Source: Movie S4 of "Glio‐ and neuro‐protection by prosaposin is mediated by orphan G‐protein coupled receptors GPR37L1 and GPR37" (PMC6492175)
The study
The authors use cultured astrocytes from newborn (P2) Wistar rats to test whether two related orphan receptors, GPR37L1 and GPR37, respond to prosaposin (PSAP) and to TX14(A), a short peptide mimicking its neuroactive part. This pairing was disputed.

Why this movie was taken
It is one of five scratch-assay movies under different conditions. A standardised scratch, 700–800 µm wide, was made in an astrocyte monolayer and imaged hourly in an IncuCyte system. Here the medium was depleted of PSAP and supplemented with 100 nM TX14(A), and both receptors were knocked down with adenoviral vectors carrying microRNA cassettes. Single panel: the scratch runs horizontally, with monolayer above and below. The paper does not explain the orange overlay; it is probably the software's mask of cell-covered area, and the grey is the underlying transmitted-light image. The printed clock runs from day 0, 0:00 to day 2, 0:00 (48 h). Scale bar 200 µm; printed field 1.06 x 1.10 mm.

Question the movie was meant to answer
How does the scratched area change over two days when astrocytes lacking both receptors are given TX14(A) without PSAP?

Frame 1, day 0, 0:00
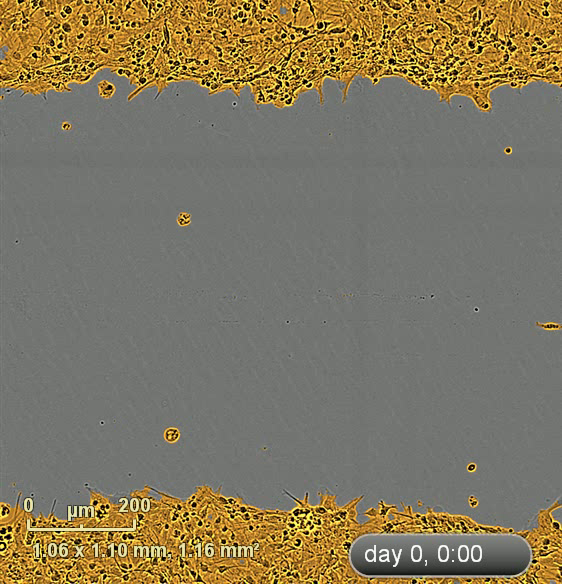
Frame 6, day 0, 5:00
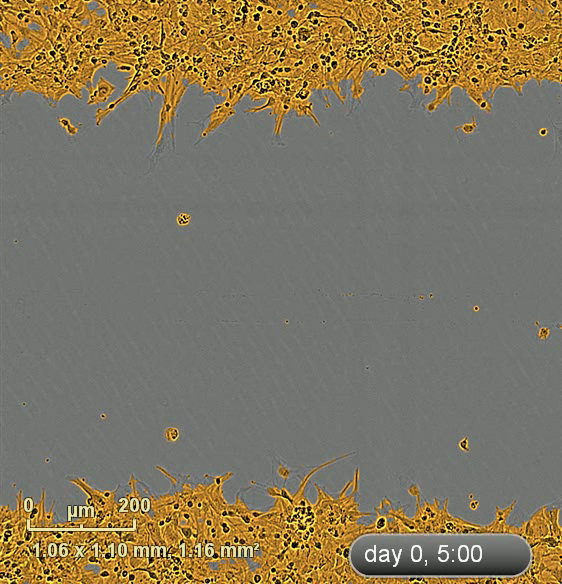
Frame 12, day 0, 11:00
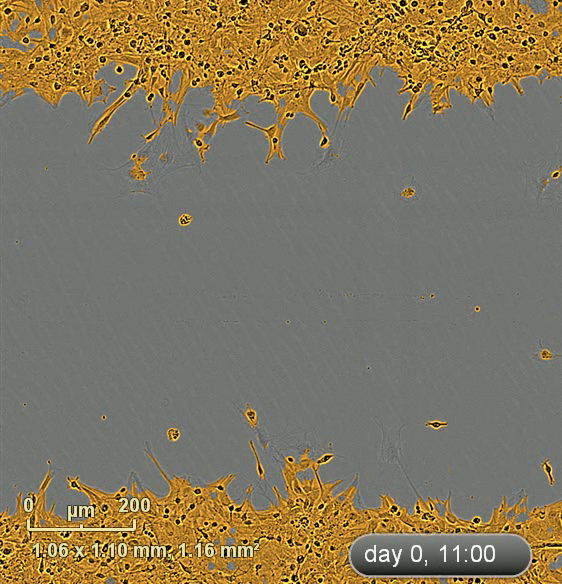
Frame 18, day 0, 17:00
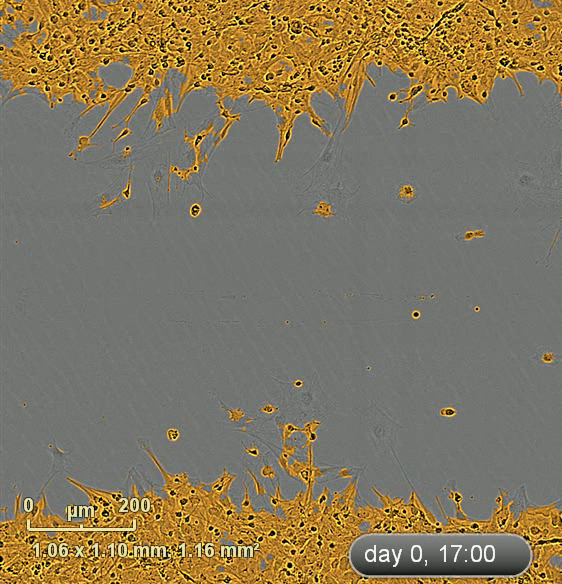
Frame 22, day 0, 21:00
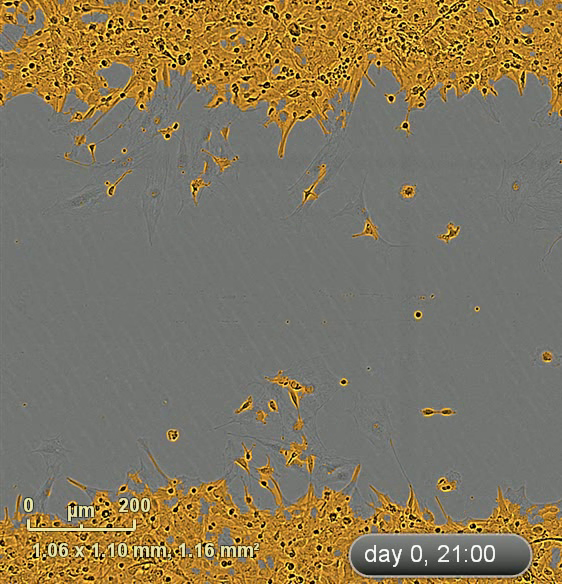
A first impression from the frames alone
Single astrocytes keep leaving the sheet while the sheet hardly follows. The frames show arms, detached cells and flat outposts far ahead of both margins, eventually spanning much of the gap, while the notes put the sheet margins at about 785 µm apart at the start and 755 µm at 48 h. Individual motility and spreading are therefore separable from collective advance. In many scratch assays, leader cells pull followers through junctions. Here that coupling seems absent or too weak. Inference: GPR37L1/GPR37 signalling may mainly support follower recruitment or cohesion rather than motility itself. The ligand-depleted companion reportedly behaves similarly, which supports missing signalling over viral toxicity, but each condition is a single field.

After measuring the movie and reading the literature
Cells cross the wound while the sheet stays
In one filmed well of rat astrocytes lacking two related receptors, and one deprived of the protein thought to activate them, the sheet beside a scratch barely moved, yet cells left from about half to two-thirds of its edge and thinly covered much of the wound in two days, mostly unseen by the software's cell mask.

The test that would decide this, tracking nuclei in the first and later rows of replicate wells, could not be run: the files are hourly, unlabelled, and one field per condition.

What is seen is clear. In the knock-down well the wound looks open at 48 hours but is not empty. The orange mask marks 8% of the original gap, while the grey image shows broad, thin cells across much of it; texture puts occupancy at 50-80%, depending on threshold. The sheet margins barely change (gap 794 to 779 µm).

Because the mask misleads, I measured texture movement just behind the top edge. The knock-down sheet moved -0.7 µm/h in the first 12 hours, zero in the next 12, and +0.4 later; the ligand-depleted sheet moved 0.2-0.3 throughout. The three signal-intact wells moved inward at 2-3 µm/h over the first day. So the static sheet is in 2 of 2 signal-poor wells, one of them without virus, and 0 of 3 others.

The front cells tell a mixed story. At 12 hours, sheet-linked cells lay more than 120 µm ahead at 28 of 56 edge positions in the knock-down well and 32 of 52 in depleted medium, but at all or nearly all positions elsewhere. Upper-quartile reach was 153-187 µm against 221-254, and median reach 125-143 against 193-226. Against a leader/follower split, therefore, the first row is affected as well, its dense occupied zone is much shallower, and it falls further behind by 18 hours.

The observation stands; the interpretation is partly supported. I lean towards failed release or recruitment from the sheet plus slower front progress, because front reach fell far less than sheet flow. Uniform slowing, the paper's account, is nearly as likely. Cells that escaped knock-down (about 93% and 80% efficiency) may contribute. Toxicity is unlikely since the control vector closes, though only the knock-down sheet loses cover. Cohesion, junctions and PKA are untested here.

The paper plots relative wound density, 25-30% in these two conditions, and calls it motility. Its example fills the depleted gap with solid blue at 48 hours. The passages and figures I opened do not separate single-cell outgrowth from sheet advance. Jammed astrocyte layers (PMC9818602) and adhesion-linked astrocyte scratch closure (PMC5837971) are known, so this is a new case of a familiar distinction.

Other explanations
1. Graded loss of motility in all cells, the paper's own account. For: the first row is also slowed and sparser, and slow crawling with crowding would leave the rows behind still. Against: at 12 h front reach falls by roughly 15-45% while sheet flow falls to 10% or less. Not excluded without nuclear tracks. About 35%.

2. Incomplete knock-down: the leavers kept receptors. For: efficiency is about 93% and 80% by bulk PCR (Fig. S5), marker brightness is uneven (Fig. S6). Against: untransduced PDM cells do much the same; but PDM may hold residual or cell-made PSAP (title of Fig. S9; figure not opened). About 12%; can coexist.

3. Mask artefact: the sheet really advances as thin cells the mask misses. For: the mask does miss most gap cells, so closure is understated. Against: texture flow behind the edge is also near zero. About 6% as sole cause.

4. Viral toxicity or poor attachment. For: only the knock-down sheet loses cover and drifts slightly back at first. Against: the control vector closes, and PDM repeats the static sheet. About 7%. Non-astrocytic round cells may be some of the isolated bodies, not the broad flat cells.

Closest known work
Nearest opened: PMC6492175 (source): same wells and closure deficit, read as motility. Left as new: the sheet-flow and edge-position measurements, and the thin cells outside the mask.
PMC9818602 (passages opened): primary astrocyte layers described as jammed and non-migratory, with the balance of adhesion and tension setting the state; same idea of a static astrocyte sheet, but no PSAP or GPR37L1/GPR37 and no scratch front in the passages read.
PMC5837971 (passages opened): reducing surface CD73 speeds rat astrocyte scratch migration; same assay, opposite sign, different molecule.
PMC11023636 (not opened): PIEZO1, leader formation and coordination in keratinocyte wounds.
PMC5664975 (not opened): review of leaders and followers.
From memory only, not tested: N-cadherin and junction flow in astrocyte scratch migration; searches 25, 28, 34 and 35 did not return that work.

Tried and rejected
Leader motility fully spared: rejected, fewer edge positions send cells out and reach is shorter. Per-movie 97th-percentile texture threshold: rejected for PDM because debris raised it to 13.6, replaced by background-scaled thresholds. First margin segmentation failed at image borders. First displacement pass had too few matches in the closing wells; redone with a shuffled-time null. Unlinked front measure contaminated by debris; redone for sheet-linked cells at both margins and three thresholds. Viral toxicity as sole cause: made unlikely by S2 and S5. Single-nucleus tracking not attempted: hourly unlabelled frames with a baked-in overlay would make it unreliable.

